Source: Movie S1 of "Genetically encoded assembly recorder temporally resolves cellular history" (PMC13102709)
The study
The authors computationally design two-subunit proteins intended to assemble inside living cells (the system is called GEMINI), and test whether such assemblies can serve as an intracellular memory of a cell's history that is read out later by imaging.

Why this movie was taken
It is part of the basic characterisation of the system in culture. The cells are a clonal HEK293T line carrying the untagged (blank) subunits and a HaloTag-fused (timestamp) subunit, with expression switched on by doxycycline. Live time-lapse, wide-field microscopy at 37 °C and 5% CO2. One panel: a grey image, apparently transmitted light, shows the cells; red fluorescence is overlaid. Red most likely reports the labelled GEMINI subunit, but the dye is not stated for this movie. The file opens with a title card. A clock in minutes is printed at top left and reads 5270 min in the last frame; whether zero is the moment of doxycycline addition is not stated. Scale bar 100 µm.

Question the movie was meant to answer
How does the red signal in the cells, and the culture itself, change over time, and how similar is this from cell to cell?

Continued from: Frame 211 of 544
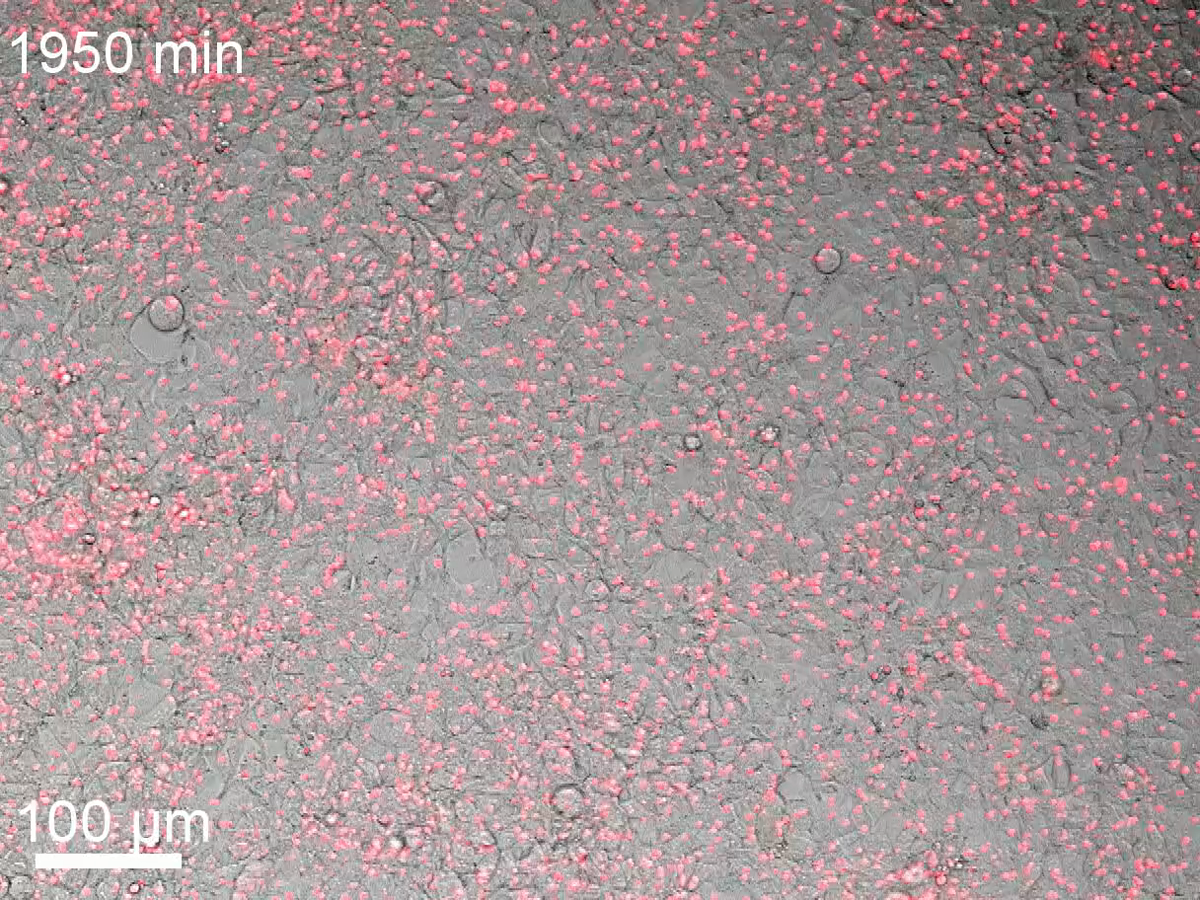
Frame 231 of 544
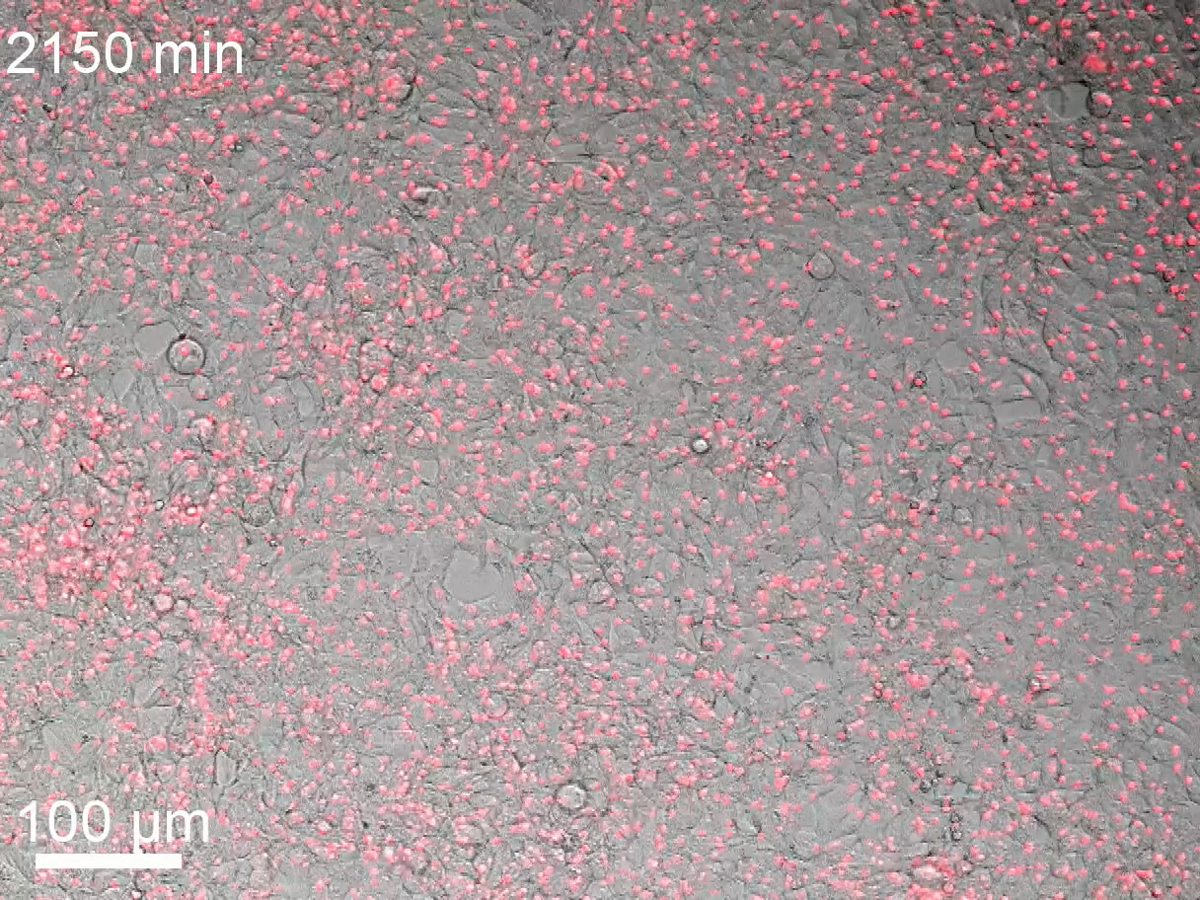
The GEMINI assemblies again keep a similar size and spread from 1950 to 2150 min, with no wave of small new puncta. Slow capture of subunits and a plateau still cannot be separated. The soluble pool, if still fed by translation, is probably too dilute to nucleate many new bodies.

The sheet keeps remodelling around them. An opening in the mid-sheet becomes clearer and sharper-edged, and two small ones grow more distinct in the sparse region, suggesting that neighbours there are pulling apart, by tension or by local cell loss. The rounded cell beside the dense patch stays round and shifts along its opening, so it is probably poorly attached or arrested. The second long-rounded cell also persists, though its outline fades by 2120 min, perhaps as it begins to flatten or leaves focus.

Near the new openings, a small dark body appears by 1980 min and remains, probably a shrunken dying cell. An older fragment cluster carries bright labelled signal around 2080 min, so assemblies may outlast their host, although dead cells can also bind dye.

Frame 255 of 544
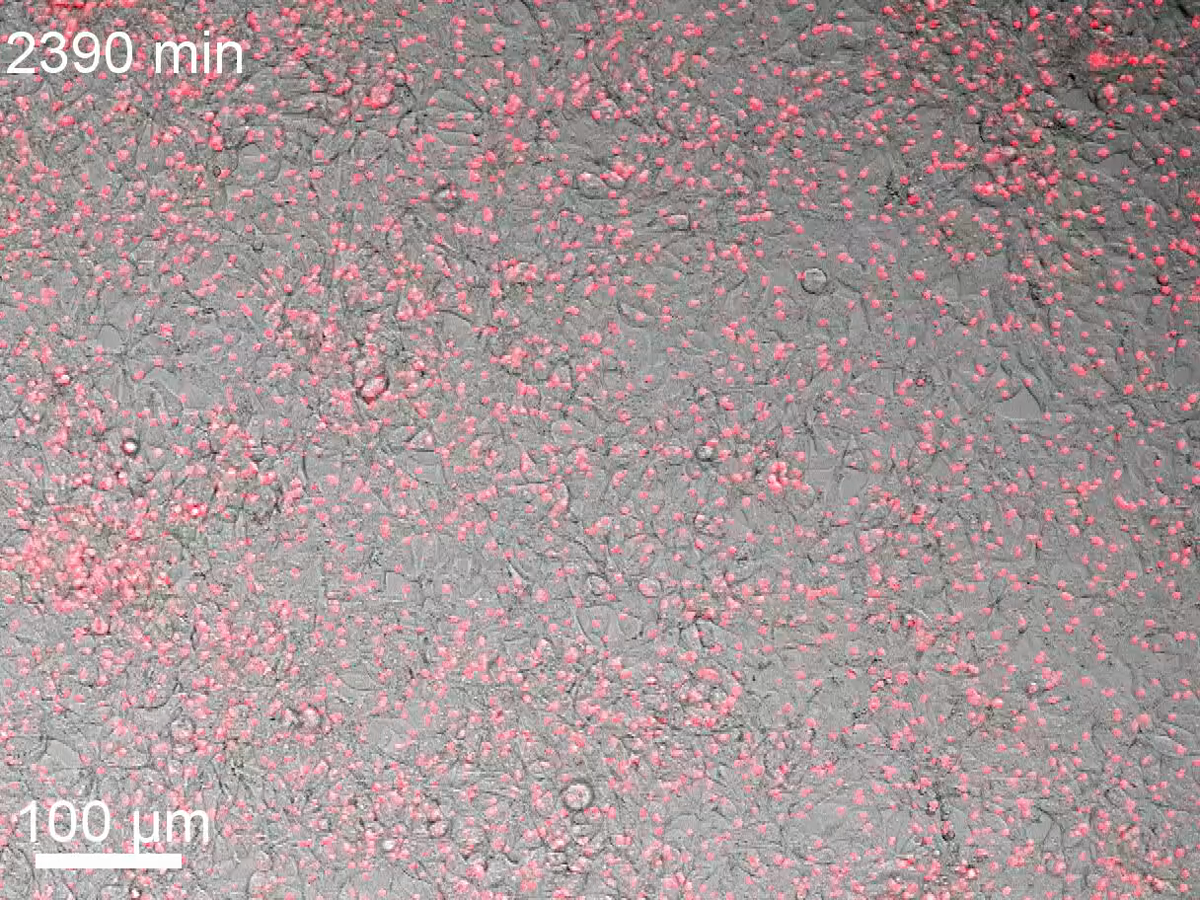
The GEMINI assemblies remain discrete and similar in size across the monolayer from 2150 to 2390 min, without a wave of small new puncta, so slow capture and a plateau still look alike.

The rounded cell beside the edge dense patch, round for at least five hours, ends in death rather than division or reattachment: it collapses into a dark, irregular cluster by 2190 min that dwindles and is gone by 2310 min. This fits apoptosis after prolonged arrest or detachment. Near the upper dense patch, two more cells probably break up from about 2270–2310 min, leaving dark, granular remains; a punctum lies against one, perhaps the dead cell's own assembly or a neighbour's. Most assembly-bearing cells nevertheless stay spread, so assemblies are not rapidly lethal. At least two other cells remain round throughout, so rounding need not end soon in death.

Neighbours close the mid-sheet opening within about two hours, and one in the sparse region, while another there persists. The sheet can therefore still repair gaps.

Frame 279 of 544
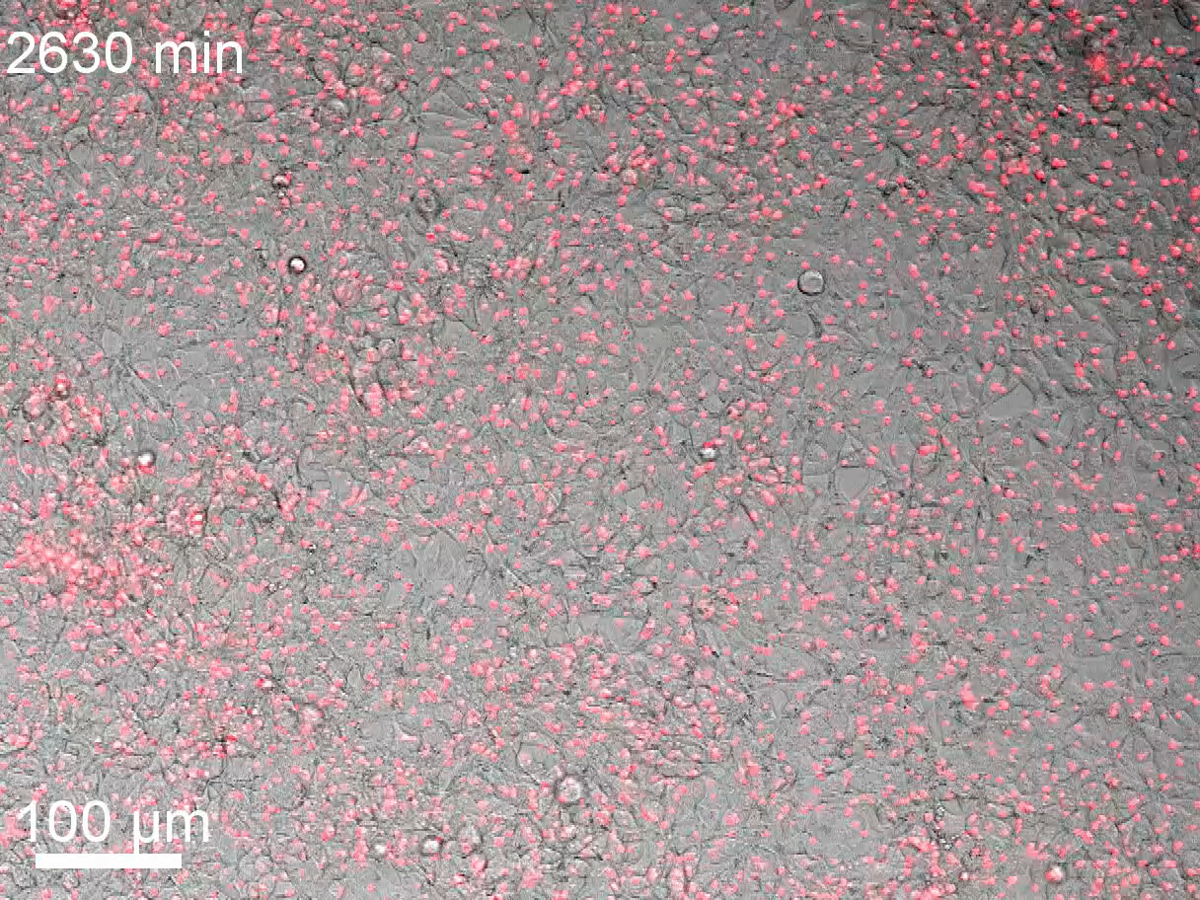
The GEMINI assemblies stay discrete, with similar size and spacing, from 2390 to 2630 min. This still cannot separate slow capture from a plateau. No loose, spreading haze of label appears, so the assemblies are probably stable, exchanging little subunit with the cytosol.

Scattered cells keep dying around them. Above the mid-sheet cluster, one cell turns granular by about 2490–2520 min and becomes a small group of fragments by 2590–2630 min, consistent with apoptosis. Label remains among the fragments, perhaps the dead cell's own assembly outlasting it, though an underlying neighbour's punctum would look the same. Just below it, a second label-bearing cell rounds up in place at about 2500–2520 min and condenses within some 20–30 min into a small, highly refractile sphere, which then stays put; rapid shrinkage of this kind suggests a dying cell.

A swollen, oval cell outline enclosing label in the cluster fades by about 2510 min without obvious fragments, suggesting respreading or movement beneath neighbours. The long-rounded cell farther across the sheet remains intact. The one near the upper dense patch is still irregular and granular, yet it neither disperses nor spreads fully, so its fate is open.

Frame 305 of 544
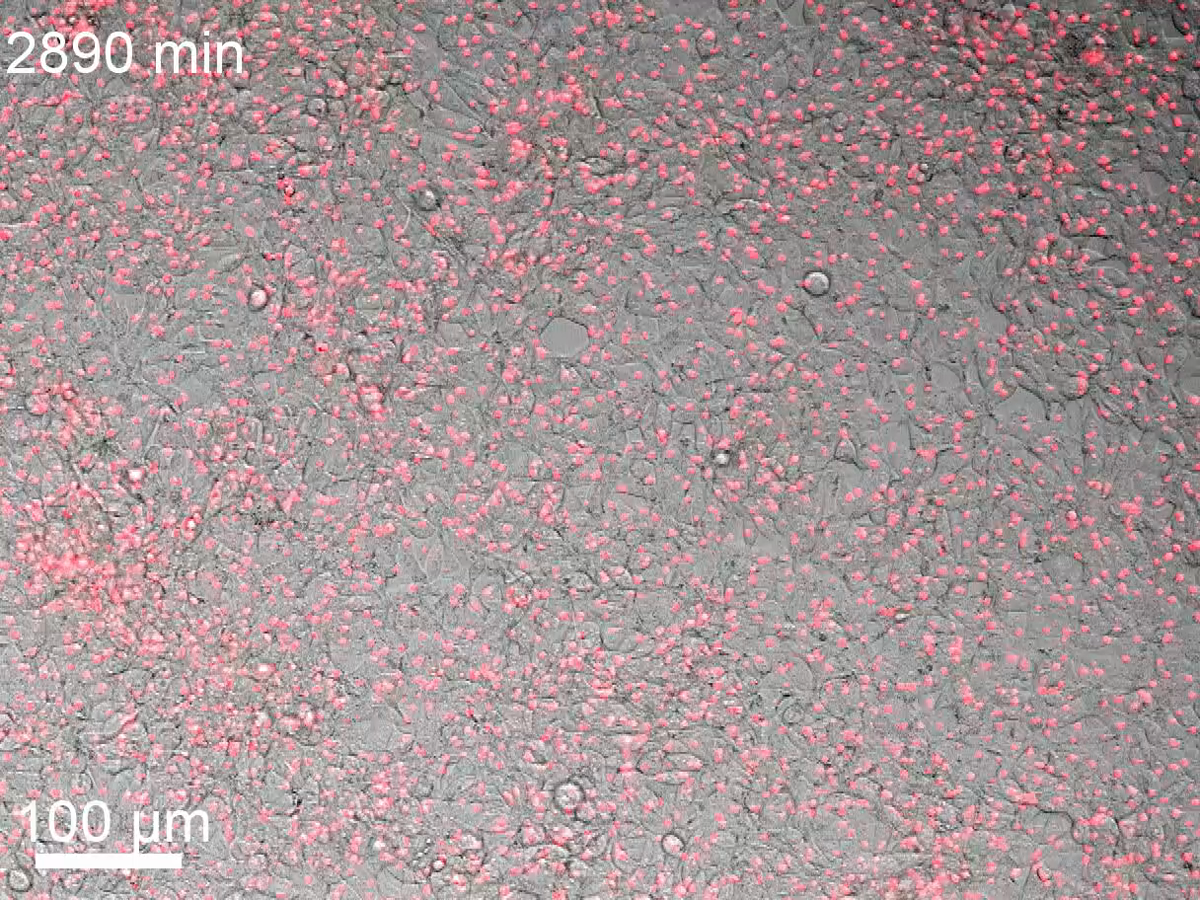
The GEMINI assemblies stay discrete and similar in size across the monolayer from 2630 to 2890 min, with no new small puncta, so a plateau still cannot be told from slow capture.

The sheet beneath keeps rearranging. In mid-sheet, neighbours part between about 2760 and 2800 min, and the gap persists as a sharp, straight-sided polygon, a shape that fits tension along the bordering cells. No fragments mark the site, so retraction is likelier than local death.

Two cells I had taken for dying complicate that reading. The refractile sphere now drifts about 35 µm, becomes broader and less refractile, and overlaps label, so it may be a loosely attached, swelling cell, alive or dying, though focus could contribute. The long-rounded cell near the upper dense patch, irregular for about twelve hours, is smooth and round again from about 2670–2690 min, unless a neighbour has rounded in its place. The fragments above the sphere remain with label among them after more than four hours, strengthening the case that an assembly outlasts its host.

In the cluster, a label-bearing cell rounds by about 2760 min and looks flatter by 2890 min. Mitosis would fit, but no daughter pair is resolved.

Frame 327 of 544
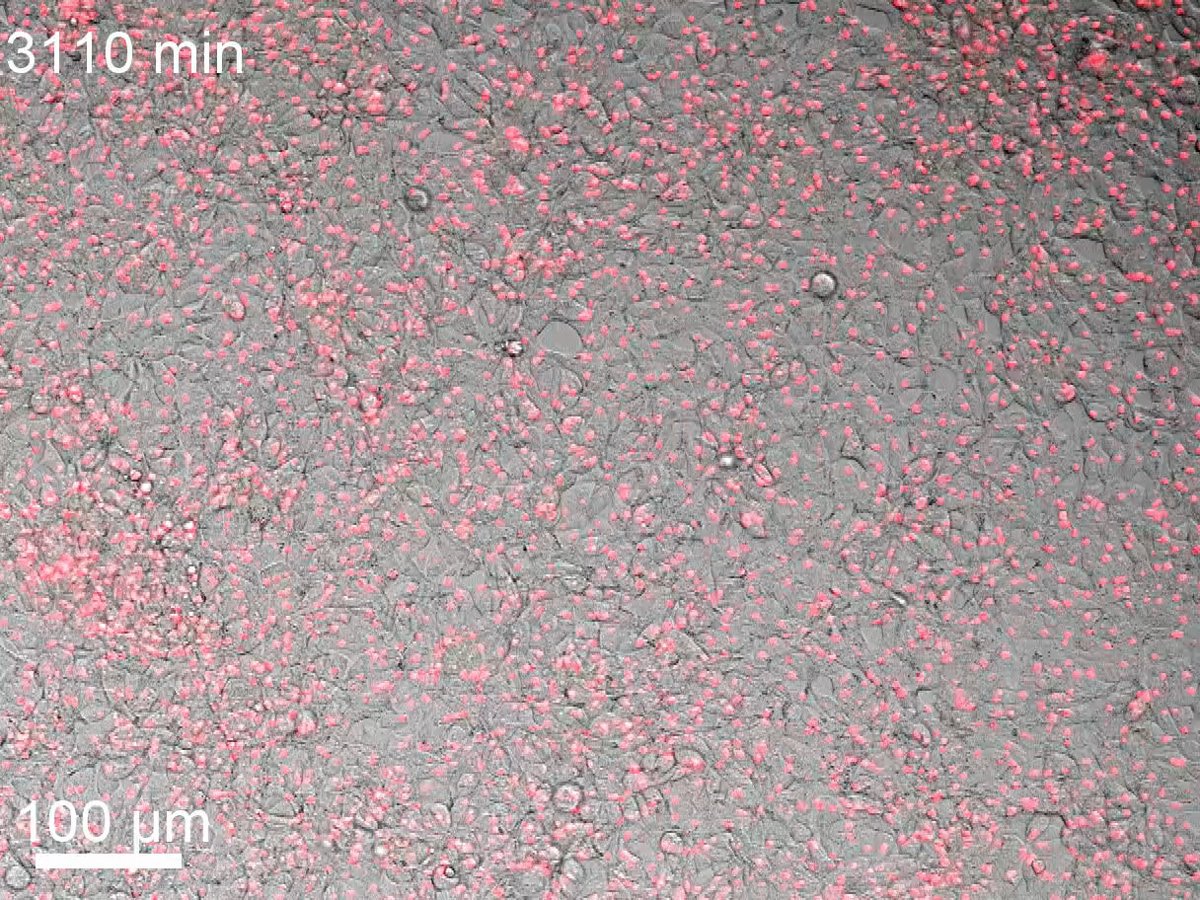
The GEMINI assemblies remain discrete and similar in size across the monolayer from 2890 to 3110 min, with no wave of small new bodies. Any ongoing synthesis is therefore probably absorbed by existing assemblies, though synthesis could also have slowed.

The mid-sheet gap survives almost four more hours, and its straight-sided rim becomes rounder. By 3070 min a dark, beaded cluster carrying label appears against that rim, so a bordering cell has probably died there, unless fragments drifted in. Because the gap came first, this death did not open it, but lost attachments could now keep it from closing. More refractile beads appear in the dense edge patch by 3000 min and remain, probably from dying cells in that crowded region.

In the sparse region, a cell with strong label stands out as rounded by about 3000 min and remains so, beyond usual mitosis; its brightness may reflect its thickness or overlapping assemblies. The drifting sphere now looks like a smaller, flatter, label-bearing oval, which weakens my swelling suggestion; partial respreading is possible.

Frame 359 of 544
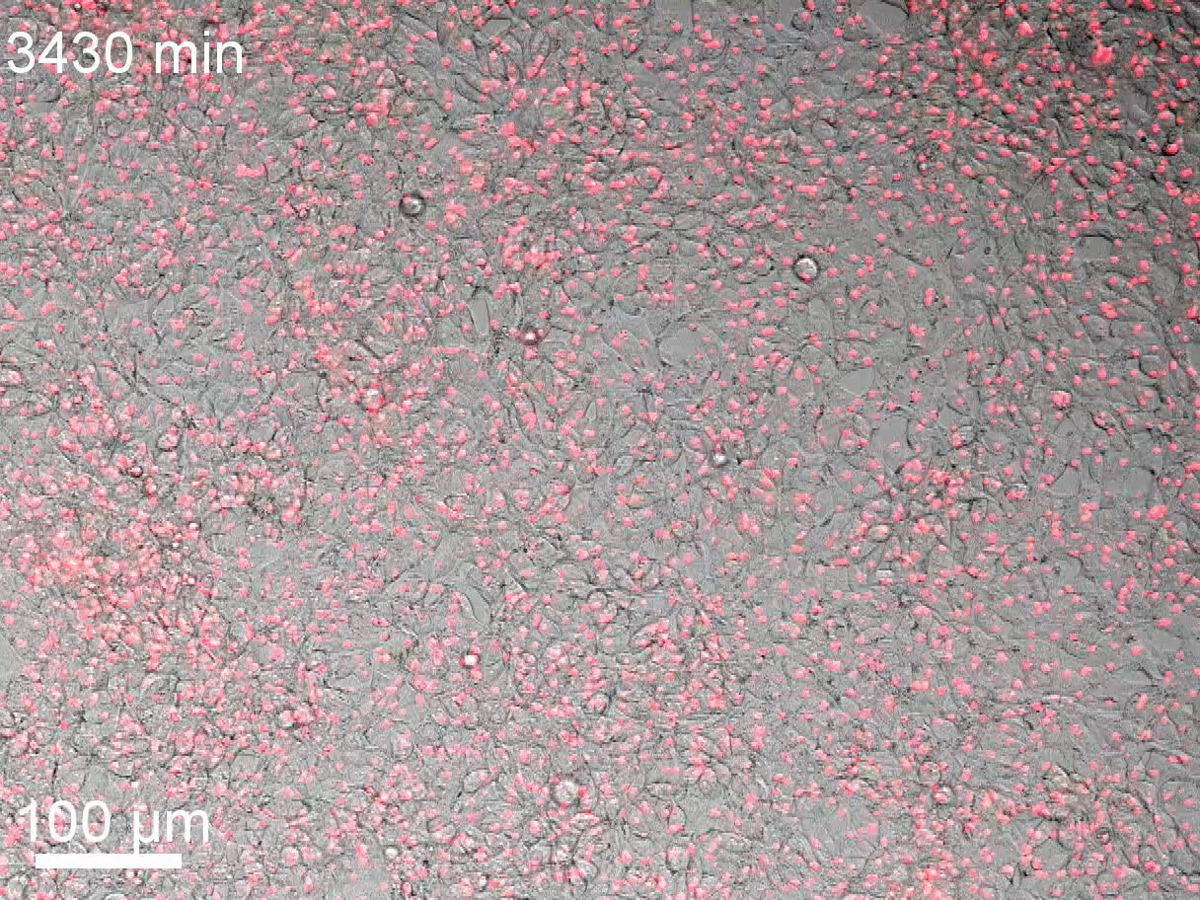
The GEMINI assemblies remain discrete and similar in size across the monolayer from 3110 to 3430 min, with no wave of small new bodies. As before, this fits either a plateau or slow capture spread over compact bodies that already have considerable volume.

The mid-sheet gap narrows from about 3200 min to a wedge, still sharp at 3320 min, and is largely closed by 3430 min. The death at its rim therefore did not keep it open for good, as I suggested it might. Its neighbours probably respread or drew the rim together. The dead cell's beaded remains condense by about 3140–3170 min into a compact, label-bearing body that is pulled along the shrinking rim and persists to 3430 min, further support for assemblies outlasting their host.

The second long-rounded cell drifts and becomes briefly smaller and less regular at about 3350–3400 min, possibly nearing death after more than forty hours without spreading. The label-bearing round cell in the sparse region stays intact. In the dense edge patch, the refractile beads become less conspicuous, so dead-cell fragments there have probably drifted off, been engulfed or lost refractility.

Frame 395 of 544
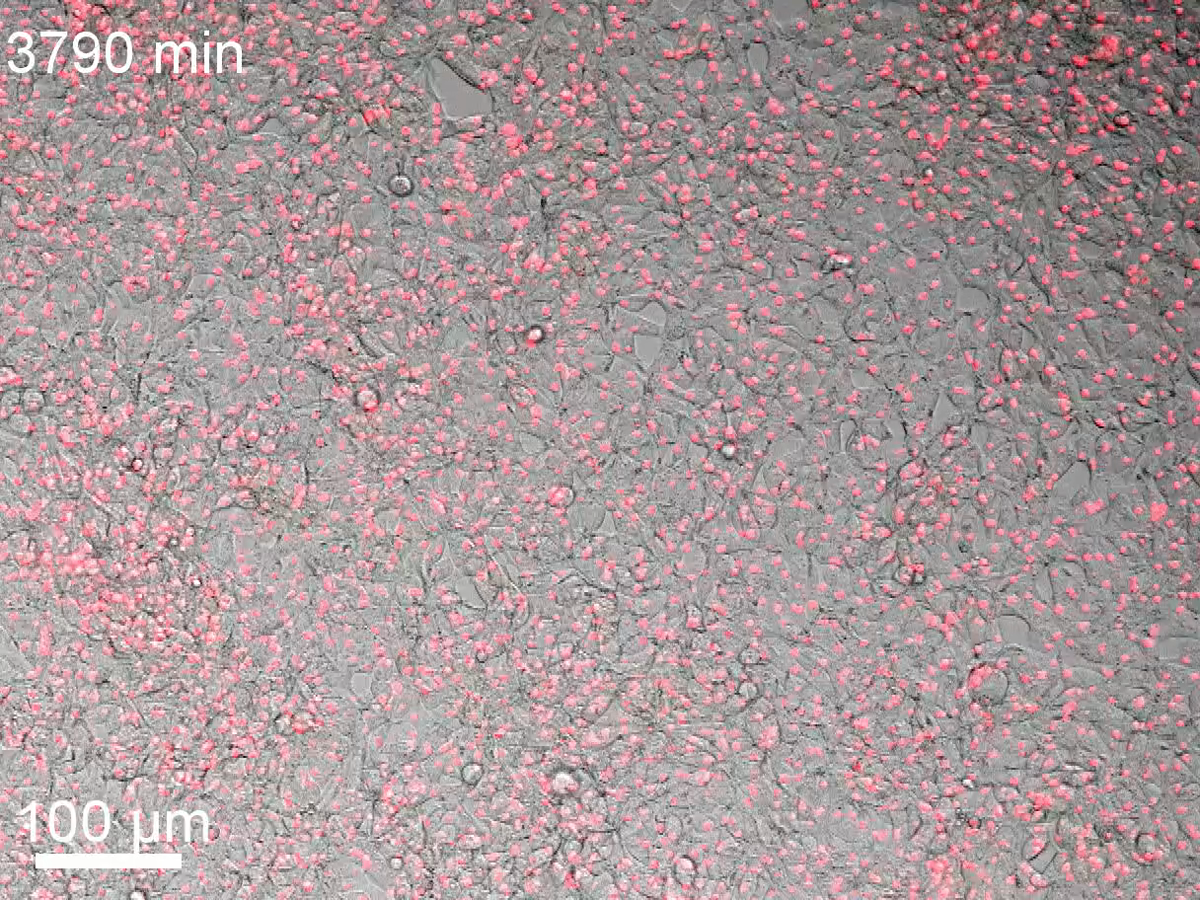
The HEK293T sheet is probably under greater tension, or losing cells faster than neighbours can cover the space. Polygonal openings become more numerous and distinct by 3790 min, especially in the sparse region, where neighbours are drawn into narrow bridges. The largest opens below the upper margin from about 3500 min, is broad by 3610 min and keeps widening. No dead cell clearly precedes it, so retraction is likelier than local death, although undetected cell loss could contribute.

The second long-rounded cell, bordering the upper sparse region, finally fails: it stays smooth until about 3550 min, some forty-six hours after rounding, becomes irregular and lobed by 3650–3670 min, and shrinks to a small label-bearing remnant by 3790 min. This resembles blebbing and apoptotic collapse after prolonged failure to spread. By contrast, the label-bearing round cell in the sparse region becomes indistinct after about 3550 min without fragments, and its single bright mass separates into several ordinary puncta by about 3770 min. That fits a flattening cell whose assemblies had been stacked together.

The GEMINI assemblies elsewhere stay discrete and similar in size, with no new wave of small puncta, so they appear stable while their host sheet remodels.

